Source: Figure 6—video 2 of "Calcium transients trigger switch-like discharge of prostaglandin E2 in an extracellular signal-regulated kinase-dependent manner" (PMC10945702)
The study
The authors use fluorescent biosensors in cultured MDCK epithelial cells and in the skin of living mice to study signalling between neighbouring cells, following protein kinase A (PKA), ERK and calcium.

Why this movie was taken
It is part of the in vivo tests of ERK signalling. The basal layer of the ear epidermis of an anaesthetised transgenic mouse (PKAchu) expressing the PKA FRET biosensor AKAR3EV is imaged by two-photon microscopy. The mouse receives the MEK inhibitor PD0325901 (5 mg/kg, intravenously; MEK activates ERK); the label "+MEKi" marks this treatment. A greyscale view opens the file, apparently the ECFP image, which shows the cells. The colour view is the YPet/ECFP ratio, reporting PKA activity from 0.9 (dark) to 1.25 (white). Scale bar 200 µm. A clock in minutes is printed and reads 085 min in the last frame; its zero point and the frame interval are not stated for this movie. The paper does not name the long bright lines.

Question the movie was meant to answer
How does PKA activity in the basal layer behave over time and space, and does it differ before and after MEK inhibition?

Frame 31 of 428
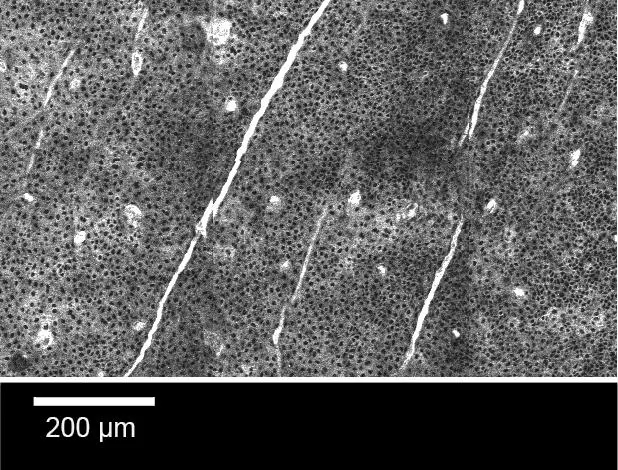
The basal layer of the ear epidermis is a continuous sheet of keratinocytes, the proliferative cells that renew the skin. Here it looks intact, packed with small cells and showing no obvious wound. Each cell appears as a dark nucleus ringed by brighter cytoplasm, as expected if AKAR3EV is kept out of the nucleus. The larger bright rounded bodies are probably hair follicles or associated structures, and the long, roughly parallel lines are probably autofluorescent hair shafts; neither is identified here.

In these cells, Gs-coupled receptors raise cAMP, which activates PKA; PKA phosphorylates the biosensor and raises its YPet/ECFP ratio. Work in other epithelia shows that a calcium rise can activate phospholipase A2, leading to release of prostaglandin E2, which raises cAMP in neighbours. ERK can phosphorylate and enhance that phospholipase, so one cell's ERK state could set whether it signals to those around it. Blocking MEK with PD0325901 tests whether PKA activity in living skin depends on ERK.

This apparent ECFP view gives the anatomy but not the PKA state. Its lighter and darker patches may reflect biosensor expression or tissue depth, so baseline activity must be read from the ratio.

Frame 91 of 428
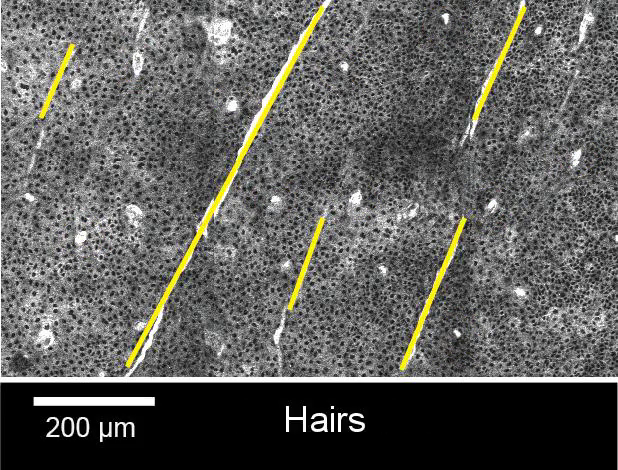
The epidermis shows no visible change: the keratinocytes keep the same positions and brightness, and with no clock running this is probably one still view held for labelling, so it cannot tell us about tissue stability or PKA.

The authors' labels do settle the anatomy, confirming that many of the rounded bright bodies are hair follicles and the long lines are hairs. Follicles are downgrowths continuous with the basal layer, so their openings interrupt the keratinocyte sheet at scattered sites. The hairs lie nearly parallel, as expected in skin where planar cell polarity tilts follicles in a common direction.

This matters for the ratio view. Hair shafts are dead keratin, and their brightness is probably autofluorescence, so ratio values along them should not be read as PKA activity. Follicle cells are alive but could differ from the surrounding epidermis in signalling or autofluorescence. The keratinocytes between these structures are the cleanest place to look for PKA changes.

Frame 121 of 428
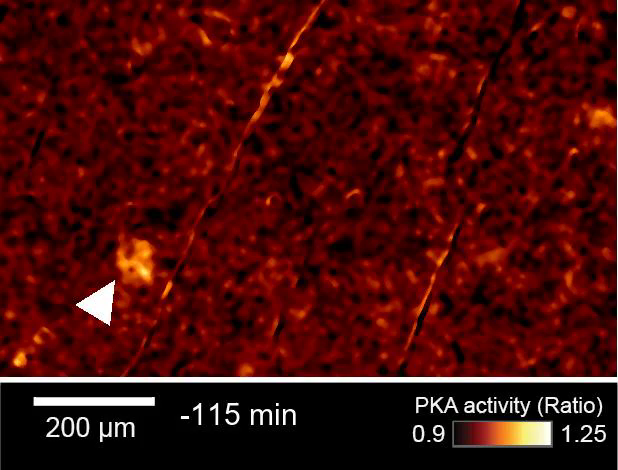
Most basal keratinocytes are resting with low PKA activity, while one compact group has switched it on together. The AKAR3EV ratio sits near the bottom of the scale across the sheet (about 0.96) but rises to roughly 1.1 in a patch about 70 µm wide, marked by the authors' arrowhead. Nuclei in the anatomy view lie about 10 µm apart or a little more, so this patch holds probably 15-20 basal cells. The patch lies between follicles, so it is unlikely to be follicle signal. A smaller patch is active elsewhere in the sheet, so such sites are sparse.

A rounded, multicellular patch suggests a shared diffusible cue, perhaps prostaglandin E2 from one cell raising cAMP in its neighbours. Neither calcium nor prostaglandin is measured here, and one time point cannot separate a brief burst from a stably active group.

The clock reads -115 min, probably before the inhibitor, so this would be baseline behaviour with MEK-ERK signalling intact. The hairs' paired high and low edges are best read as optical mismatch, not PKA.

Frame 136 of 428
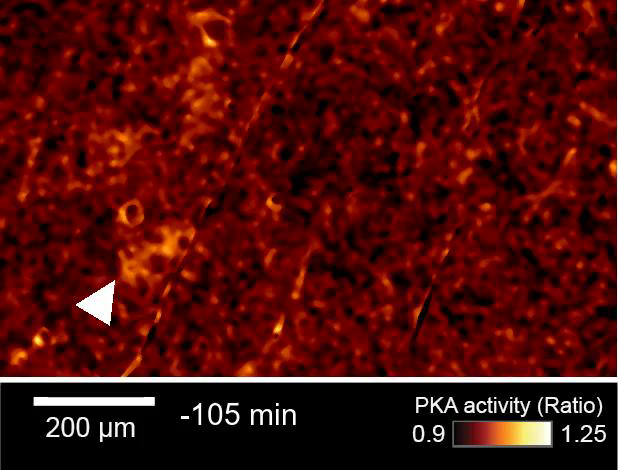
The first PKA-active patch is changing within minutes, so it looks more like a transient response than a stable cell group. By -110 min keratinocytes between it and the nearest hair begin to respond. By -105 min the original cells have dimmed, and the strongest activity lies roughly 70 µm away, beside that hair. Phosphatases resetting AKAR3EV as cAMP falls would explain the dimming. The shift could be a lingering signal spreading outward or a second release from a neighbour; a small lipid such as prostaglandin E2 could probably cross this distance within one 5-minute step, so the sampling cannot decide.

Two broader, weaker patches have also appeared roughly 200-300 µm away, one faintly hinted at by -110 min, while the small distant patch has faded. The intervening sheet stays mostly low, favouring separate local sources over a continuous wave.

A ring beside the first patch, possibly a follicle wall, also gains ratio, but hair signals change too, so movement or focus may contribute there.

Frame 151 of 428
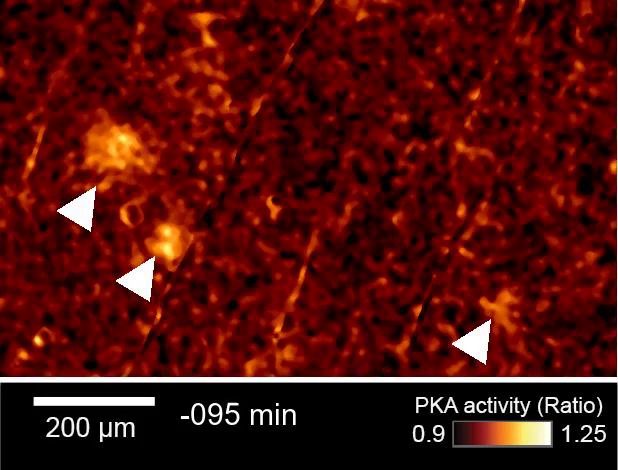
Separate groups of keratinocytes are now activating PKA, each on its own schedule. The weak, patchy group seen at -105 min fills in by -100 min and is about 120 µm across by -95 min, with AKAR3EV highest near its middle and lower toward its edge. That gradient is what a central source of a diffusible cue such as prostaglandin E2 would produce. The gradual build-up could reflect continued release or slow accumulation of phosphorylated sensor.

The cells beside the hair brighten further over these 10 minutes but stay in place, while the original group next to them sinks toward baseline. This favours a second local source over a front still moving outward.

A third, smaller group, faint at -100 min, appears more than 500 µm away. The cells between remain low, so no visible wave links it to the others. The other broad, weak patch does not strengthen, so not every modest rise becomes a full response.

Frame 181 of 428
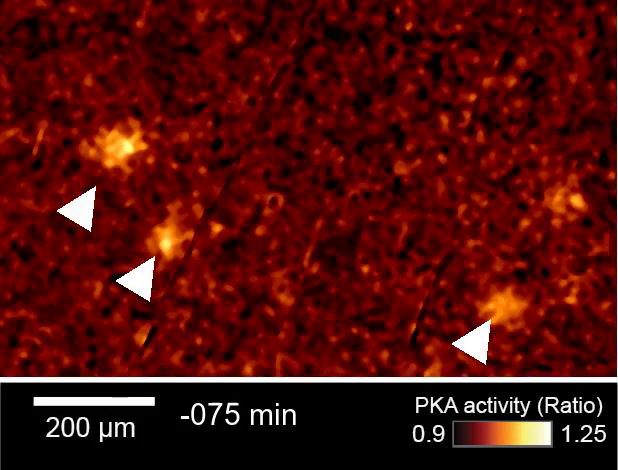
The active keratinocyte groups are now sustaining PKA activity rather than firing briefly. The two groups nearest the first response stay high for the full 20 minutes without travelling. The broad one stops spreading and pulls in slightly, its weaker fringe falling while a bright, off-centre core remains. The one beside the hair dims only a little. Continued or repeated release of a cue such as prostaglandin E2 could hold the core up while clearance lowers the edges; slow dephosphorylation of AKAR3EV could also prolong the signal. These persistent groups qualify my earlier picture of a response changing within minutes: durations clearly differ.

The third group grows from an irregular patch into a rounded one about 80 µm across by -85 min, then holds. A fourth starts around -80 min, roughly 200 µm from it, as a small bright spot with weakly active neighbours, and widens by -75 min. That fits local release recruiting nearby cells, though the source cell cannot be identified. With no active bridge visible between them, the fourth probably started independently.

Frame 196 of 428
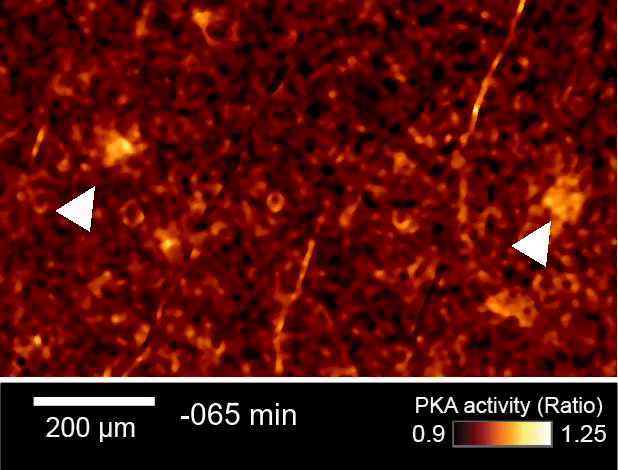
The older PKA responses are winding down while the fourth is still recruiting cells, so the groups follow separate timetables rather than one tissue-wide signal. Around the fourth site, neighbours of the early bright spot catch up by -70 min, and by -65 min they form a rounded group about 80 µm across in which that spot no longer stands out. A diffusible cue shared among neighbours could even out activity this way.

Beside the hair, the active group shrinks to a small central remnant after about 40 minutes; the broad group also dims and loses its outer cells. Losing the rim before the core is expected if a central source weakens and cAMP first falls below the activating level farthest away. The third group instead breaks up unevenly, so individual cells probably also differ in how fast they reset AKAR3EV.

At -65 min hairs and follicle-like rings also gain ratio, suggesting a small focus or alignment shift, so scattered faint rises are not convincing new responses.

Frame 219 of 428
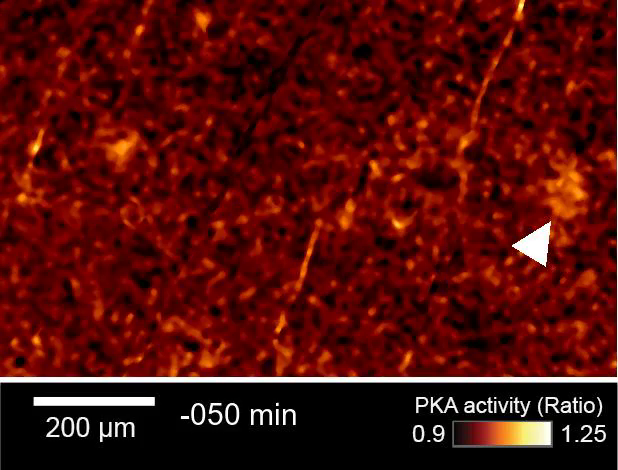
PKA activity is switching off in the three older groups, with no convincing new group starting. The third group shrinks abruptly: most of its area drops out of view between -65 and -60 min, leaving a small remnant that is gone by -50 min. The remnant beside the hair also disappears, while the broad group shrinks to a dim core about 50 µm across, roughly 55 minutes after it first appeared. These three fall to half their peak within about 5 minutes of one another, although they began up to about 10 minutes apart.

Within the cells that were still active at -65 min, the third group's raised ratio falls by nearly half in 5 minutes and by about three quarters in 10. Keratinocytes can therefore reset AKAR3EV with a half-time of around 5 minutes. This weakens my suggestion that slow dephosphorylation prolongs the signal; plateaus of 20 minutes or more better fit sustained cAMP, perhaps from continued prostaglandin E2 release.

The fourth group peaks at -60 min, holds through -55 min, then dims at -50 min across nearly its whole width rather than from the rim. Some follicle structures fade too, so a focus shift may contribute.

If negative times precede the inhibitor, these responses end on their own, so the test of MEK is whether new ones keep starting.

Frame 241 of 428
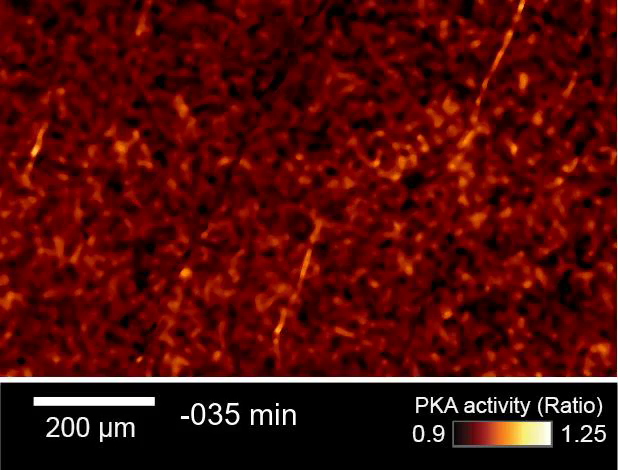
The last two compact PKA-active groups switch off, returning most of the basal sheet to rest while the clock is still negative. The fourth group loses activity in steps: its cells dim at -45 min, break into scattered, weakly active cells by -40 min, and no longer form a group by -35 min, about 45 minutes after the group began. This steady decline makes a real fall in PKA more likely than the focus shift I considered at -50 min. The uneven break-up suggests that, as a shared cue wanes, cells differ in cAMP breakdown or phosphatase activity. The broad group's core shrinks to a small spot at -40 min and scattered cells by -35 min, after about 70 minutes.

The sheet is not wholly silent. Speckled, modest rises beside another hair, on the far side of the long main hair, cover a wider area with each step, although they form no compact group yet. They lie where the biosensor image is dimmest, so noise or depth could contribute as well as weak PKA activity.

If the inhibitor is given at zero, this near-lull arises without it. A short quiet spell after treatment would therefore not, by itself, show that PKA responses need MEK.

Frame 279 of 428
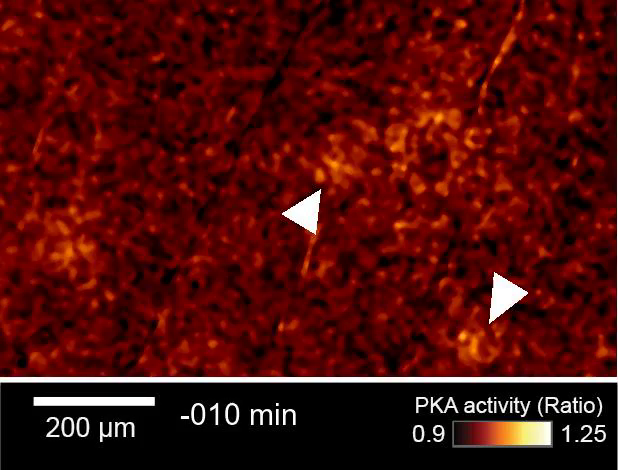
Keratinocytes have begun a new round of local PKA responses about 15-20 minutes after the last compact group ended, still before time zero, so baseline signalling restarts on its own. One group builds slowly around a labelled hair follicle, from faint scattered cells at about -20 min to a diffuse patch about 100 µm across at -10 min. A compact group that is only hinted at by -15 min is clear at -10 min, and another, about 50-70 µm wide, appears within that last 5-minute step near a second labelled follicle; the authors' arrowheads mark these two. The three lie hundreds of micrometres apart, and their timing differs, again favouring separate local sources, perhaps of prostaglandin E2. Two starting close to follicles could mean something or be chance, since follicles are common here.

A fourth, unmarked response comes first. Beside the hair across the sheet, the speckled cells strengthen by -25 min into an irregular patch about 80-125 µm across, peak around -20 to -15 min and ease by -10 min, when the marked groups have only reached the same ratio. If this is PKA, the sheet never became fully quiet. Its ragged shape, and its place where the biosensor image is about 40% dimmer, leave noise or tissue depth as alternatives.

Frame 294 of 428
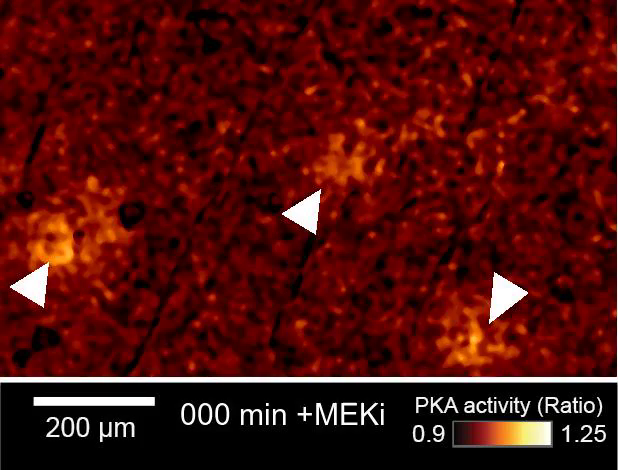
Three groups of keratinocytes are already in full PKA response as the inhibitor arrives. The clock reads 0 min with "+MEKi", confirming that all earlier activity was baseline. The slow-building group, now marked by the authors, gains most: its core strengthens at -5 min and again at 0 min, while weaker cells extend past the labelled follicle to make a group nearly 200 µm long. The compact group near the edge of the field widens to about 120-140 µm including its fringe, and the middle one fills in by -5 min, then holds. A strong core with a weaker fringe again fits a local diffusible cue.

The irregular patch beside the hair thins to scattered specks. It was already easing before hairs and follicles began to lose ratio, so an optical change may add to its decline but need not explain all of it. That loss in the hairs is visible from -5 min, before the injection label, so a small focus or alignment shift was under way independently of MEK.

MEK blockade acts upstream of the proposed prostaglandin release, so cAMP already raised should still drive PKA for a while. These groups may therefore outlast the injection; the real test is whether new ones start.

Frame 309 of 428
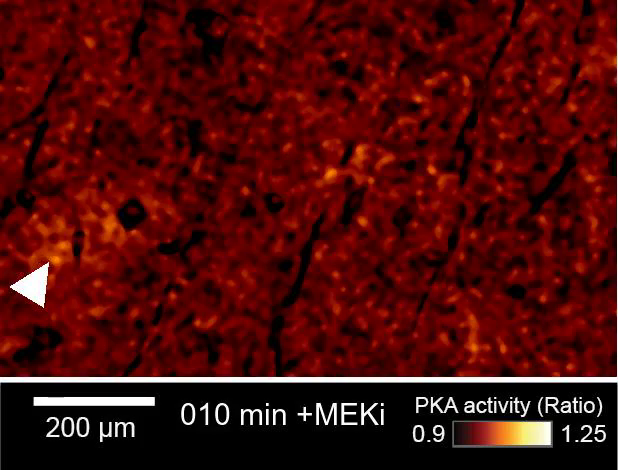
All three PKA-active groups decline within 10 minutes of MEK inhibition, and no convincing new group starts within the sheet. The group near the field edge falls fastest, losing much of its area by 5 min and keeping only a faint streak at 10 min. The middle group breaks into scattered cells, while the broadest group persists but dims, its core losing its lead over the fringe. Each has lost about half of its raised ratio by 10 min. A few cells brighten at one corner but are cut off by the field edge.

The near-simultaneous fall fits a common cause, but it is not unprecedented: three baseline groups also fell to half within about 5 minutes of one another. More telling, two of these groups were still gaining at 0 min and turned down within 5-10 minutes, without the 15-25 minute plateau of the main baseline groups. MEK inhibition could act by reducing phospholipase A2 activity and prostaglandin E2 release; in HeLa cells a 10-minute pretreatment modestly cut the amount released per calcium transient without changing the neighbours' sensitivity (PMC11496778). cAMP breakdown and phosphatases would then reset AKAR3EV.

The case is not settled: hairs keep darkening throughout the field, so a focus or alignment shift may exaggerate the loss. Ten quiet minutes is also shorter than the earlier lull.

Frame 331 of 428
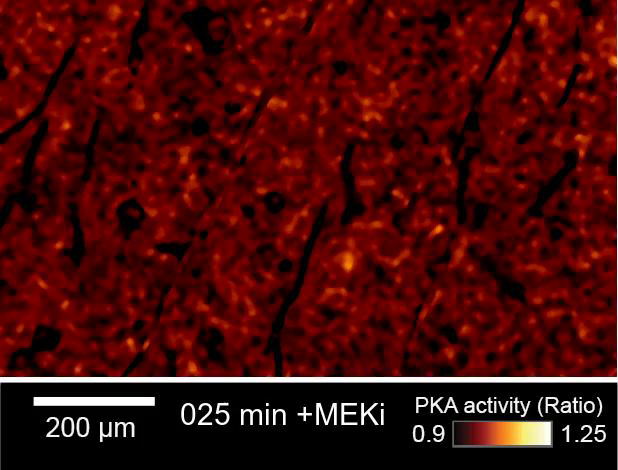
The last PKA-active groups return to rest, leaving no broad multicellular response in view by 25 min after the inhibitor. The group around the follicle collapses fastest between 10 and 15 min, leaving a few dim cells and a ring about 45 µm wide beside a neighbouring follicle-like body. The cells fade by 20 min and the ring by 25 min; its shape suggests a follicle-associated structure rather than ordinary keratinocytes. Remnants of the other two groups fade too.

Measured between half-rise and half-fall, these groups lasted about 20-30 minutes, against about 33-44 for the main baseline groups, as expected if blocking MEK-ERK cuts prostaglandin E2 release while existing cAMP is broken down. Most of the surrounding sheet keeps its baseline ratio, so focus drift alone is unlikely to explain the loss, although the area at the bottom of the ratio scale has roughly doubled since injection.

At 25 min a spot about 25-30 µm across, perhaps a few cells, brightens beside the short central hair without recruiting neighbours so far. Cells at one field corner are also active from 10 to 25 min, but the edge hides their extent.

No clear group has started within the sheet for about 35 minutes, but baseline showed a gap of up to about 60 minutes between compact starts, so the quiet is suggestive, not decisive.

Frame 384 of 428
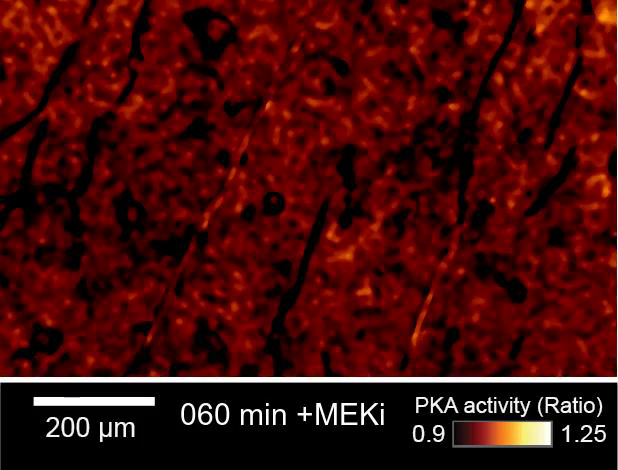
The interior of the epidermal sheet stays largely quiet under MEK inhibition: from 25 to 60 min, no keratinocyte group there builds into the broad PKA response seen at baseline. The spot beside the short central hair spreads only into an irregular patch about 40-50 µm wide by 30-35 min, then dims and fragments, leaving weak scattered cells at 60 min. A second weak patch appears on the other side of that hair around 40 min and is gone by 60 min. A third, about 30-40 µm wide and beside a follicle-like body near the field edge, is strongest from 35 to 45 min. If these are genuine, some cAMP signalling survives but recruits few neighbours, as expected if less ERK-supported prostaglandin E2 is released; residual ERK activity or a MEK-independent source could explain them.

The main exception is the field corner. Cells there, active since the first minutes after injection, dim at 40-45 min and then brighten again, reaching by 60 min a ratio as high as the groups present at injection. The edge cuts them off, so a real new response cannot be excluded.

No clear new group has started in full view for about 70 minutes, slightly longer than the baseline gap. The tissue is also changing optically: dark areas spread, mostly on the side that held the first baseline groups. Without an untreated control here, prolonged anaesthesia or imaging could contribute to the quiet.

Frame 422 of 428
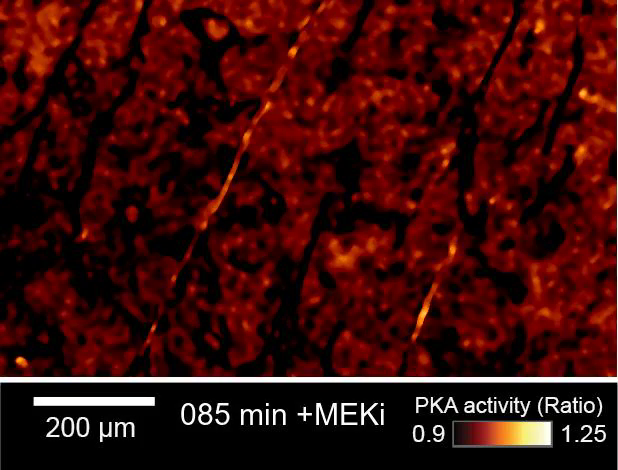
The interior of the basal sheet stays without a full PKA response to 85 min after the inhibitor, although weak local ones survive. Beside the short central hair, the earlier patch fades to a few cells by 65-70 min, then recovers from 75 min into an uneven group about 80 µm wide at 85 min. It never gains the bright core of the baseline groups. Repeated weak activity at one site could mean a local cAMP source persists but releases too little prostaglandin E2 to recruit strongly; incomplete ERK blockade or a MEK-independent input is also possible.

The corner cells strengthen further at 65 min into a compact cluster against the field edge, as bright as the groups present at injection, and fade from 70 to 85 min. This may be a true response seen in part, so the block need not be complete. A faint broad rise in another corner and a compact spot near an edge are harder to judge. On the side that held most baseline groups, the resting ratio sinks and dark areas spread to about half of the sheet, suggesting focus or tissue drift; a strong group should still stand out there, a weak one might not.

About 95 minutes without a strong new group in full view outlasts the baseline gap, supporting ERK-dependent initiation or amplification. In the same study's movie of mouse ear skin without a drug label, four groups start within 60 minutes. One mouse without a vehicle control still cannot prove it.

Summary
Basal keratinocytes of the mouse ear epidermis mostly rest at low PKA activity, but small neighbouring groups switch it on together. From -115 min the first group responds; others follow beside the long hair, in a broad patch, and at two distant sites by about -80 min. The groups are about 60-120 µm wide, stay in place, and last up to about 70 minutes. The compact ones are essentially off by -35 min. An irregular, unmarked patch beside another hair strengthens at about -25 min, and three marked groups start between about -20 and -10 min and are active when the MEK inhibitor arrives at 0 min. They fade within 10-25 min. Up to 85 min only weak patches appear in the interior of the sheet, plus one brighter cluster cut off by a field corner.

A local cue, probably prostaglandin E2, would explain this: it raises cAMP in neighbours, PKA phosphorylates AKAR3EV, and the response ends as the cue clears and phosphatases reset the sensor. ERK could support release through phospholipase A2. The movie measures neither prostaglandin, calcium nor ERK.

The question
The movie answers partly. In space and time, the description is clear: before treatment, PKA rises in discrete, stationary groups that start at different times (frames 121-241 and 279-294), with no tissue-wide wave. After MEK inhibition, the existing groups decline together (frames 309-331). Baseline groups could also end together, but the last ones are shorter: about 20-30 minutes between half-rise and half-fall, against about 33-44 for the main baseline groups. No strong new group appears in full view for the rest of the movie (frames 384-422). About 95 minutes pass between the last strong start and the end, longer than the roughly 60-minute baseline gap between compact starts; the study's movie of ear skin without a drug label shows four starts in 60 minutes. This supports a MEK-ERK requirement, but does not prove it: there is one mouse, few events and no vehicle control here. The corner cluster at 60-70 min may be a real response under inhibitor, and late dark areas, covering about half of the side that held most baseline groups, suggest focus or tissue drift that could hide weak ones.

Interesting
1. Group duration varies up to about 70 minutes, although one group lost nearly half of its raised ratio in 5 minutes and about three quarters in 10. Long plateaus may therefore reflect continued cue release rather than slow dephosphorylation. Moderately sure of the variation, unsure of the cause. Test: block prostaglandin synthesis during a plateau and image faster.

2. The first responders dim as cells about 60-70 µm away, beside the long hair, become active (-115 to -105 min). One release could trigger another, or the two could be independent. Low confidence from one case. Test: image calcium with PKA, and compare the spacing and timing of many starts with chance.

3. Under inhibitor, one site beside the short central hair responds weakly, fades by 65-70 min and recovers to about 80 µm wide by 85 min; cells at a field corner respond more strongly, dim at 40-45 min and peak again at about 65 min. Persistent local sources could act with little ERK. Low confidence, because hair signals and focus also change and the corner is cut off. Test: repeat with a wider field, an ERK sensor, a phosphorylation-dead AKAR3EV and a prostaglandin-receptor blocker.

